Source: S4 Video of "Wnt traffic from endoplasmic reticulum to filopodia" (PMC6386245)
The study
The authors follow fluorescent Wnt proteins inside living human cultured cells using RUSH, a retain-and-release system. A streptavidin hook in the endoplasmic reticulum (ER) holds the tagged Wnt until added biotin frees it, so that its movement can be followed from a common start.

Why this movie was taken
To examine the role of Wntless (WLS), a membrane protein that binds Wnts. Left panel, labelled: RKO WT cells. Right panel, labelled: RKO WLS KO cells (WLS knocked out by CRISPR-Cas9). Both were transfected with RUSH-eGFP-WNT3A and given 100 µM biotin 18 h later. Green is eGFP-tagged WNT3A; no other structure is marked. Live spinning disk confocal imaging, 60x objective, 37°C. Each panel has a printed clock (min:s), running from 00:00 (biotin addition) to 34:20; about 20 s between distinct images, inferred from the frame count. No scale bar is visible, and whether images are single planes or projections is not stated for this movie.

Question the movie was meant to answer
Where is the tagged WNT3A over time after biotin, and does its distribution differ between cells with and without WLS?

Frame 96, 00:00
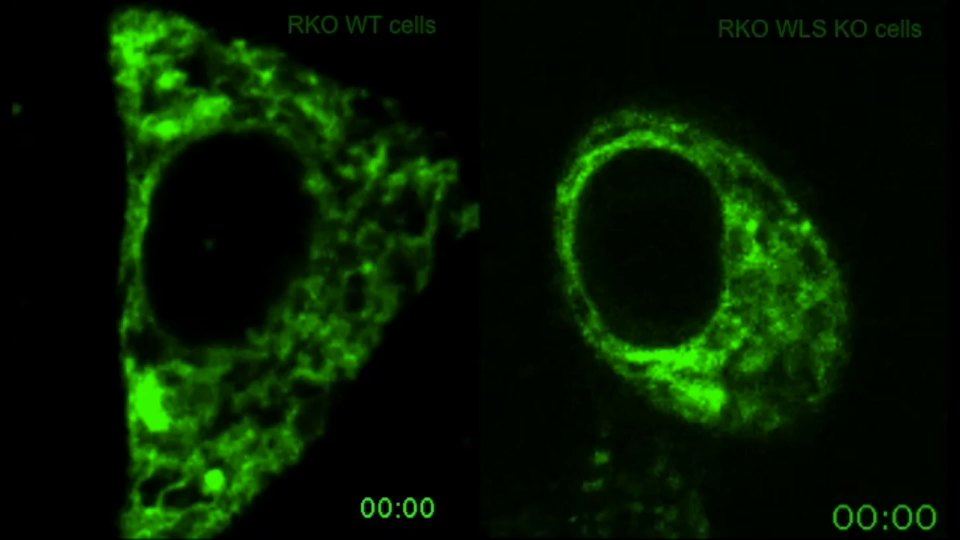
Both cells are holding WNT3A in the ER, as expected at the moment biotin is added. In the WT cell the tagged protein fills a branching network of tubules and sheets throughout the cytoplasm. In the WLS knockout it traces a sharp rim around the nucleus, the nuclear envelope, which is continuous with the ER, and extends into the surrounding reticulum. Both nuclei exclude it, and neither cell shows a clear outline of labelled plasma membrane.

From other work, newly made WNT3A enters the ER, where the acyltransferase Porcupine attaches a palmitoleate lipid. WLS shields that lipid in a membrane cavity and escorts the Wnt through the Golgi to the cell surface. Here the streptavidin hook has held back that traffic; biotin should displace WNT3A from it, so that any further retention must have another cause. The test is whether WNT3A can leave the ER without its carrier.

The WT cell also contains several very bright clumps, one beside the nucleus. These are probably stacked or swollen ER packed with overexpressed protein, but without a Golgi marker, some leakage past the hook cannot be excluded. The two cells already differ in shape and ER layout, so each is best compared with its own starting state.

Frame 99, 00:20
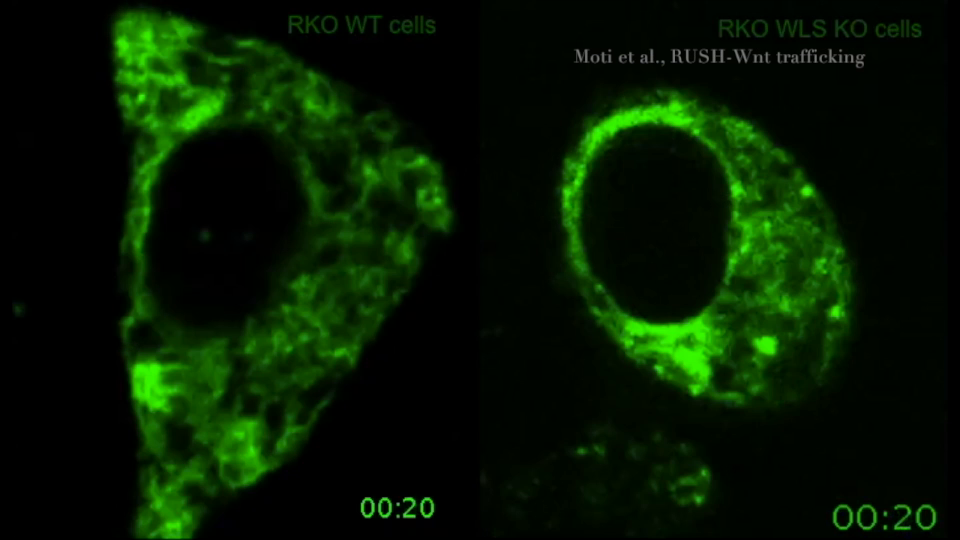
Twenty seconds after biotin, WNT3A is still in the ER in both cells, while the ER itself is being rearranged. In the WT cell the tubules and loops have taken up a new pattern, especially toward the periphery, as expected of a network that motors and membrane fusion reshape within seconds. The small compact clump far from the nucleus has given way to a broader, looser patch, which fits packed ER better than a stable Golgi, though it does not prove it.

In the WLS knockout, WNT3A still marks the nuclear envelope and reticulum. The rim looks thicker on one side and a bright spot has appeared in the cytoplasm. Because the nucleus and a dim neighbouring cell also shifted, a slight change in focus or position could explain both, so the spot is not evidence of export.

Biotin probably has only begun to reach the hook, so the lack of a WT–knockout difference says nothing yet about WLS.

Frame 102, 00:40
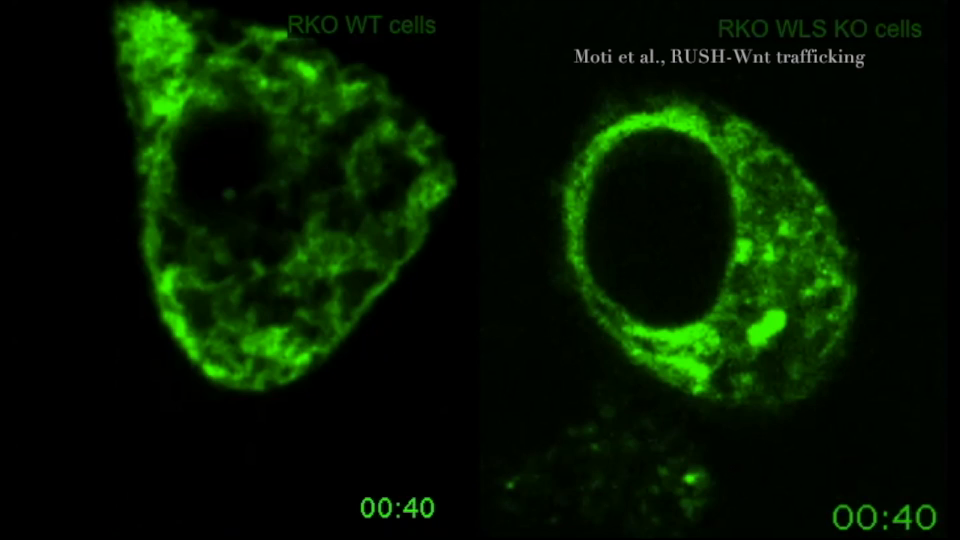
WNT3A remains in the ER of both cells, and neither shows convincing export 40 seconds after biotin. In the WT cell it still fills tubules and sheets, but the nuclear profile has shrunk and blurred while the cell's lower extension has vanished. A different optical level through the cell would explain both changes. Real retraction of the extension is possible, but alone it would not easily shrink the nucleus. The thin line along the edge is therefore probably ER lying just beneath the membrane, not WNT3A delivered to the surface.

In the WLS knockout, the nuclear envelope stays sharp and nearly the same size, yet the cytoplasmic spot has become a larger, elongated body, with smaller bright spots near the envelope. Its persistence makes a focus shift alone less likely than I suggested. It may be packed ER or clustered WNT3A; Golgi arrival this early would be unusually fast for released RUSH cargo, and no Golgi marker can test it.

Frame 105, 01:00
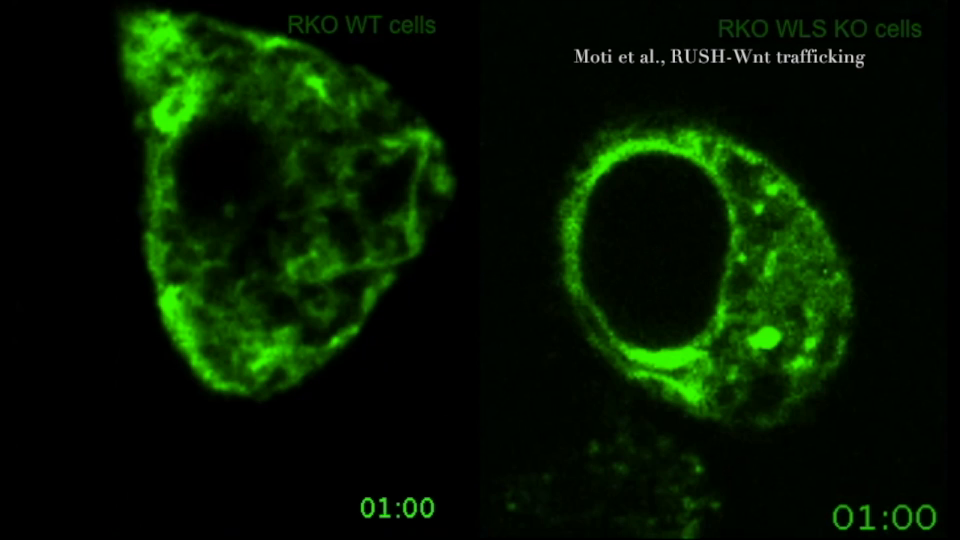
WNT3A is still in the ER of both cells one minute after biotin, while the membranes holding it keep rearranging. In the WT cell, long, nearly straight strands now cross the peripheral cytoplasm where there were curved loops. They are probably ER tubules drawn out along microtubules, or thin sheets seen edge-on. A bright ring with a darker centre now sits beside the nucleus, perhaps an ER sheet curled around a cytoplasmic pocket. Neither structure indicates export.

In the WLS knockout, WNT3A still outlines the nuclear envelope, and the layered ER at one end of the nucleus now appears as a compact crescent against it. The large cytoplasmic body persists but is shorter and rounder, while the smaller spots have changed position. A Golgi receiving cargo should brighten or grow, so this body fits packed ER or an aggregate better, although a slight focus change could also shrink it. There is still no WLS-dependent difference to interpret.

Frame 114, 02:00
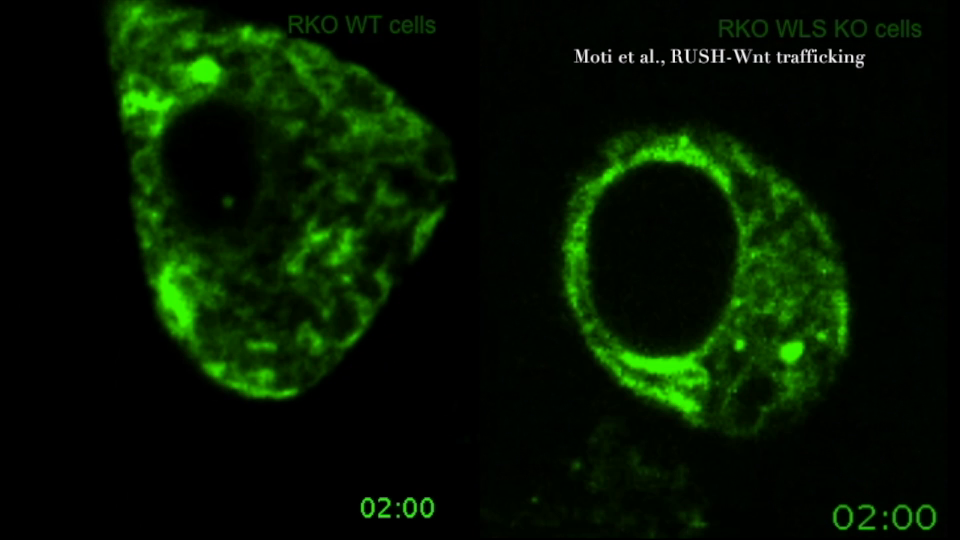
WNT3A is still mainly in the ER of both cells at two minutes, with no clear sign that WLS has begun to make a difference. In the WT cell, the straight strands near the outer corner gave way within 20 seconds to short, branched tubules, while a few parallel strands ran under another stretch of the cell edge only at 01:20, as expected of dynamic ER. The ring beside the nucleus gave way to a compact body that brightened, while short, bright segments gathered deeper in the cytoplasm. These could be regrouped ER or the first cargo concentrating for export; persistence and loss of the reticular signal would favour export. The faint dot within the nuclear profile is probably an inward fold of the nuclear envelope, seen end-on.

In the WLS knockout, WNT3A still outlines the nucleus, and the ER at one end has opened into stacked layers. The large cytoplasmic body was absent at 01:20 and then reappeared, so it probably moves through the focal plane, and its earlier shrinkage says little about whether it is Golgi.

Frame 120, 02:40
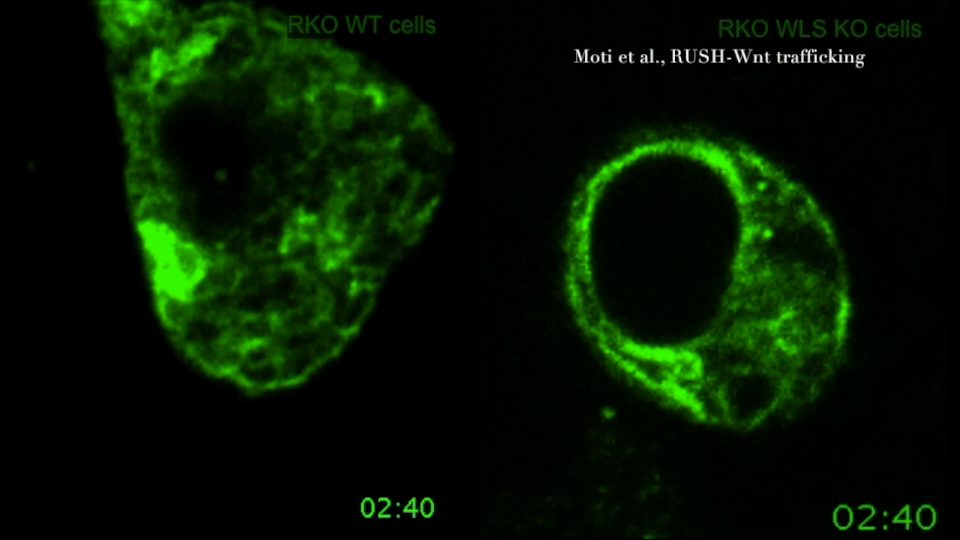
WNT3A is still largely in the ER of both cells, but in the WT cell it is concentrating at one site. The patch between the nucleus and the nearby cell edge grew steadily over 40 seconds into a dense, cup-like mass with a dimmer pocket. This is probably ER sheets stacking or curling together, or sliding into focus. Early cargo collecting near the Golgi is possible, but the surrounding reticulum has not clearly emptied. The compact body on the nucleus's other side spread into strands, so it now looks more like regrouped ER than an export site. The intranuclear dot persists in place, which supports a fold of the envelope.

In the WLS knockout, WNT3A still marks the nuclear envelope and stacked ER. The large cytoplasmic body is gone again, either out of focus or dispersed, while small spots lie near the envelope elsewhere. ER also outlines a rounded, unlabelled compartment, probably a vacuole. No WLS-dependent difference is yet established.

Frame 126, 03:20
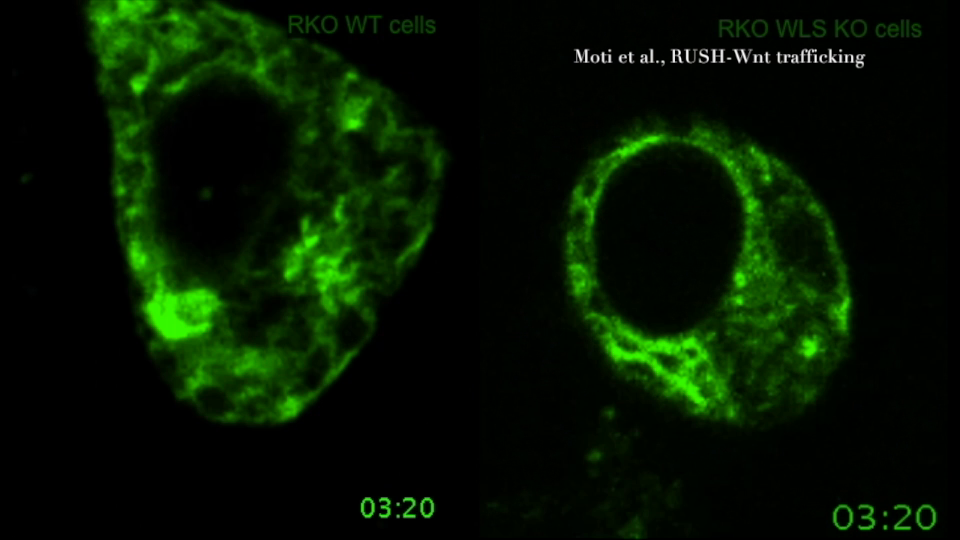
WNT3A is still in the ER of both cells, but in the WT cell two bright regions now last from image to image. The dense mass near the cell edge slid along it toward the lower end and kept its identity, again forming a cup around a dimmer pocket. It is therefore more likely a coherent stack of curled ER than a passing overlap of tubules. Short bright segments on the nucleus's other side stayed together and sharpened. They could be early cargo at the Golgi or export sites, but the surrounding network is still loaded. The nuclear profile has widened while its internal dot remains, as expected if focus moved along a tubular fold of the envelope.

In the WLS knockout, WNT3A still marks the envelope, and the stacked ER has opened into branching layers. The cytoplasmic body, or one like it, reappeared compact at 03:00, then became a dimmer cluster, so it shows no steady filling. No WLS-dependent difference is established yet.

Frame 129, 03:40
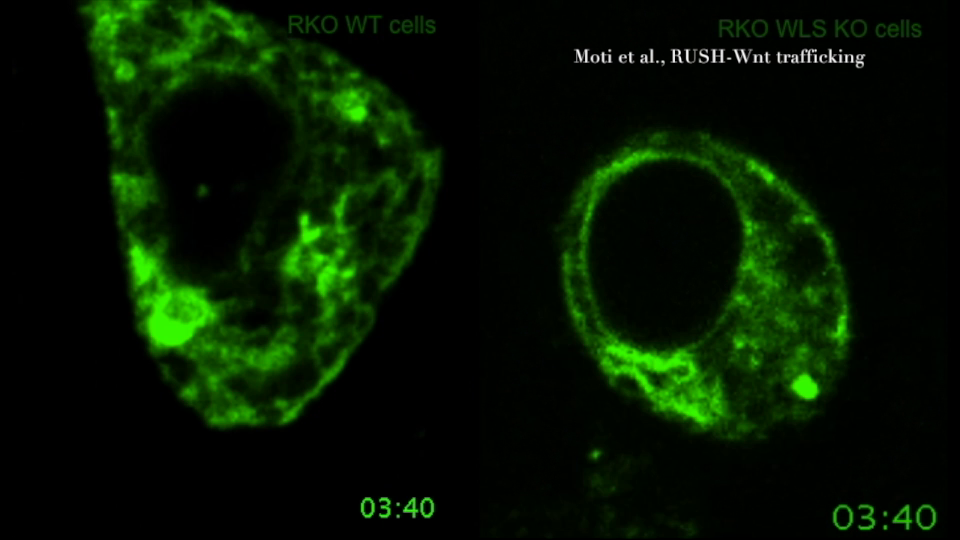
WNT3A is still in the ER of both cells, and neither has visibly emptied its network. In the WT cell, the dense mass near the edge has stayed in place and rounded up, with a very bright base and a ring-like lobe around a dimmer centre. This strengthens the idea of a curled ER stack or whorl. The bright segments on the nucleus's other side now join into a branching, antler-like cluster. Branching fits ER tubules better than separate carriers, although early Golgi arrival remains possible.

In the WLS knockout, the cytoplasmic body has changed from a dim cluster to a compact, intense one within 20 seconds. The nuclear envelope also became thinner and crisper, with cortical ER now separate from it along one side, so a focus shift probably contributes. Having come and gone before, the body is more likely a mobile aggregate or packed ER than Golgi filling with cargo. The stacked ER beside the nucleus remains loaded, and no WLS-dependent difference is established.

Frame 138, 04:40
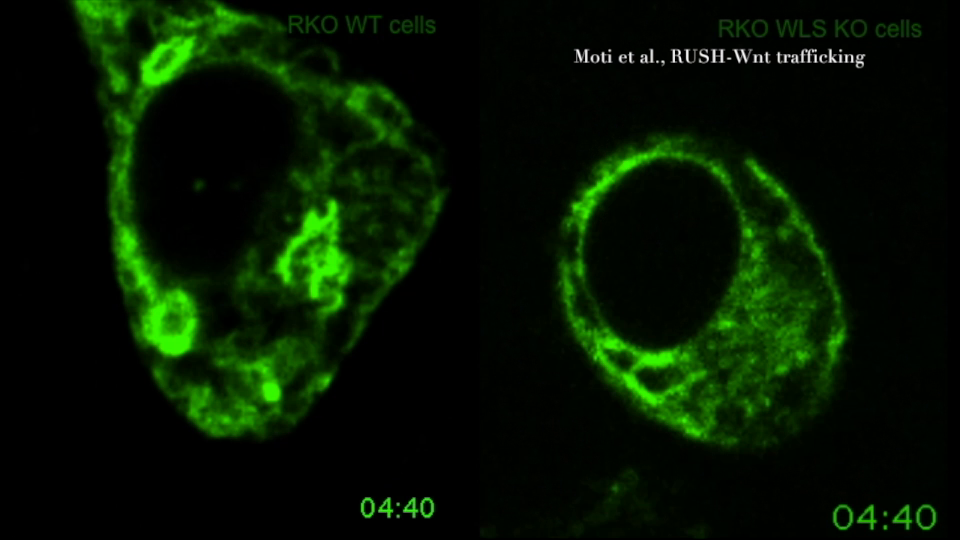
WNT3A in the WT cell is probably now reaching the Golgi, giving the first hint of a difference between the cells. The branched cluster beside the nucleus has kept its place since 03:40, and its separate segments have brightened and joined into a thick, folded ribbon whose total signal has about doubled, while the network between it and the outer cell edge has dimmed by about 12%. This shape and steady gain fit a Golgi ribbon filling with cargo, so I was probably wrong to favour ER tubules at 03:40. The nuclear profile has widened too, but only to the size it had in the first 20 seconds, when no ribbon was visible, so a change of focal level alone does not explain the ribbon. No Golgi marker confirms it. The dense mass near the cell edge has opened into a ring around a dark centre, and a similar ring lies at the nucleus's other end. Both fit curled ER, which still holds much WNT3A.

In the WLS knockout, WNT3A remains in the nuclear envelope and fine reticulum, with no comparable ribbon. Its cytoplasmic body faded by 04:20 and is now gone, again unlike a filling Golgi. One cell of each type, this early, cannot establish WLS dependence.

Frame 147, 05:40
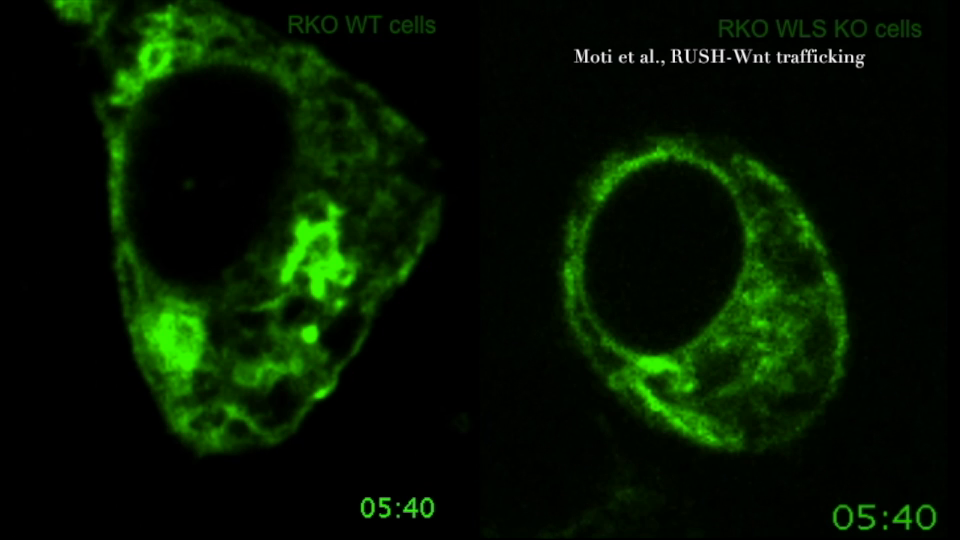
WNT3A keeps concentrating in the WT cell's probable Golgi, while the knockout still shows only ER. The ribbon beside the nucleus stays in place through every image, passing from a folded mass to two parallel bars and back to a thick, joined structure that now outshines the surrounding reticulum. Lasting this long while the ER around it reshuffles strengthens the Golgi reading; the bars are probably neighbouring stacks cut at a slightly different level. A bright dot between the ribbon and the lower cytoplasm appeared at 05:20 and intensified in place. It could be a carrier or a Golgi fragment, but its direction of travel is unknown.

The ring near the cell edge opened into a U continuous with the ER strand along the nucleus, then filled into a meshed, softer-edged mass. That continuity supports curled ER still holding WNT3A.

In the knockout, WNT3A still marks the envelope and reticulum, and the layered ER has folded into a dense band, with no ribbon forming. The contrast is growing, but still rests on one cell each.

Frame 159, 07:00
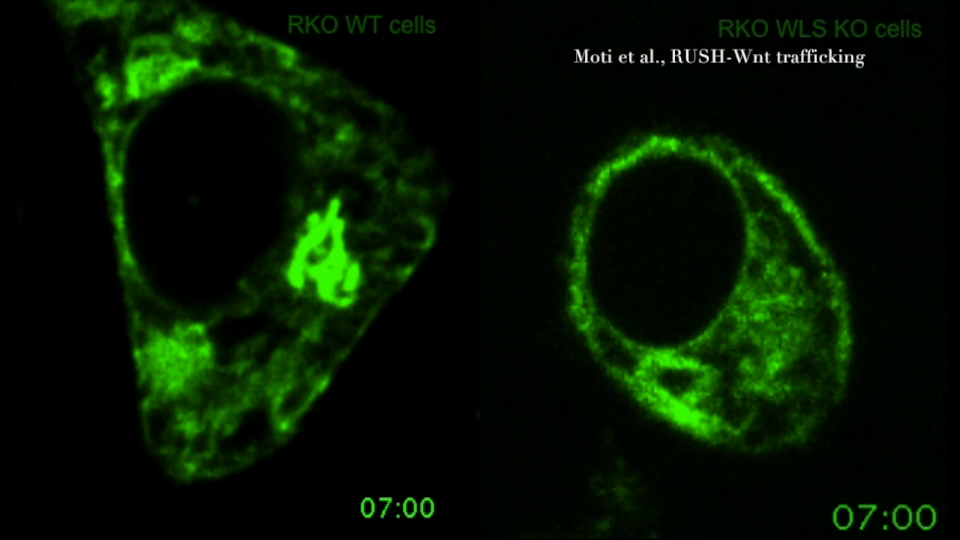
WNT3A is now moving from the ER into the WT cell's probable Golgi, which is brightening and taking on a clearer ribbon shape. From 05:40 to 07:00 the structure stays beside the nucleus while its segments sharpen into thick, closely packed strands, now well above the surrounding ER in brightness. The dense ER mass near the cell edge fades and loosens into a mesh. This could be ER giving up cargo, though a focus change may contribute, and the rest of the network is still loaded.

The bright dot below the ribbon is gone by 06:00, when two smaller dots lie closer to the ribbon; one remains at 06:20 and none by 06:40. This fits carriers or fragments joining the Golgi, but 20-second sampling cannot link them into a track.

In the WLS knockout, WNT3A still fills the nuclear envelope and reticulum. The folded ER beside the nucleus has opened into a loop around an unlabelled pocket, and small cytoplasmic spots come and go without building a ribbon. This fits a need for WLS in ER exit, but is still one cell each.

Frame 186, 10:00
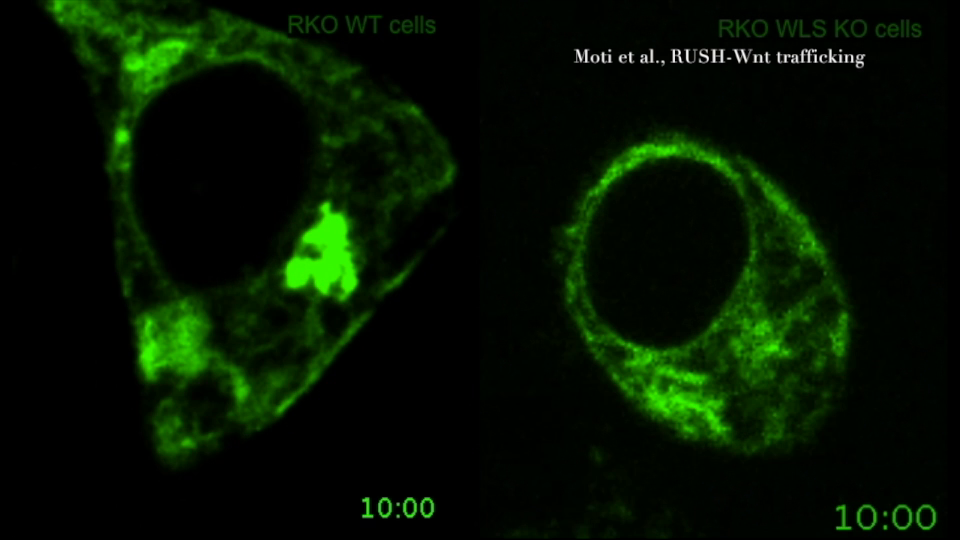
WNT3A keeps accumulating in the WT cell's probable Golgi, but more slowly. Over three minutes the ribbon holds its place beside the nucleus as its strands thicken and the gaps between them narrow, though an opening near its centre persists. Its brightest area grows by about a quarter; display saturation may hide further gain. The outer reticulum, already about 30% dimmer than at 03:40, now fades no faster than the knockout's ER (about 7% each), as bleaching alone could do. ER in the lower cytoplasm loses about 17%, so further draining is probably modest and uneven. The dense ER mass near the cell edge is still loaded.

A bright dot present by 08:00 stays just below the ribbon until 09:00, is farther from it by 09:20, and is gone by 10:00. If it is the same dot, it is moving away, so it could be a post-Golgi carrier, though a wandering pre-Golgi carrier or Golgi fragment is possible. Another bright spot appears on the nucleus's far side at 08:20 and is still there, beside the cell edge, at 10:00. No surface delivery is evident; the bright cell edge is probably still cortical ER.

In the WLS knockout, WNT3A stays in the envelope and reticulum. The ER loop has flattened into layered sheets, and no ribbon forms, strengthening the contrast between these two cells.

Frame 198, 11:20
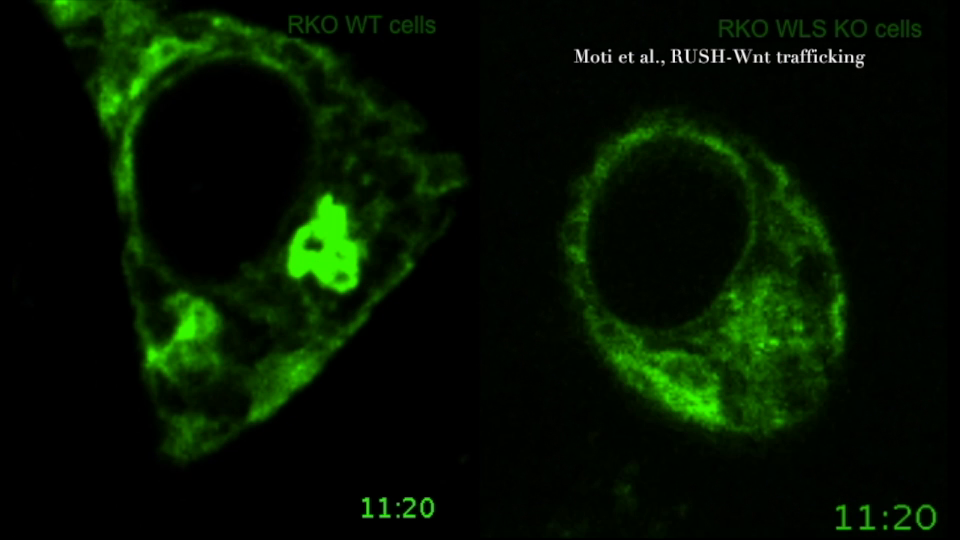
The WT cell's probable Golgi is holding a large WNT3A load while carriers may be moving around it. The ribbon stays beside the nucleus as a loop around clear gaps. Its saturated area grows a little further, but saturation hides how much cargo it is gaining.

Small WNT3A spots appear between the Golgi and the cell's outer corner from 10:40, and a brighter one in the lower cytoplasm only at 11:00. They could be carriers in either direction, or ER tubules seen end-on. The dense ER mass near the edge shrinks and breaks up, while a sheet-like patch forms along the opposite edge by 11:00. This looks more like ER being redistributed than simply emptied, and does not show surface delivery.

In the WLS knockout, the layered ER reopens around an unlabelled pocket. The cytoplasmic patch beside the nucleus becomes broad and grainy but no brighter than nearby ER, so WNT3A still shows no Golgi-like concentration.

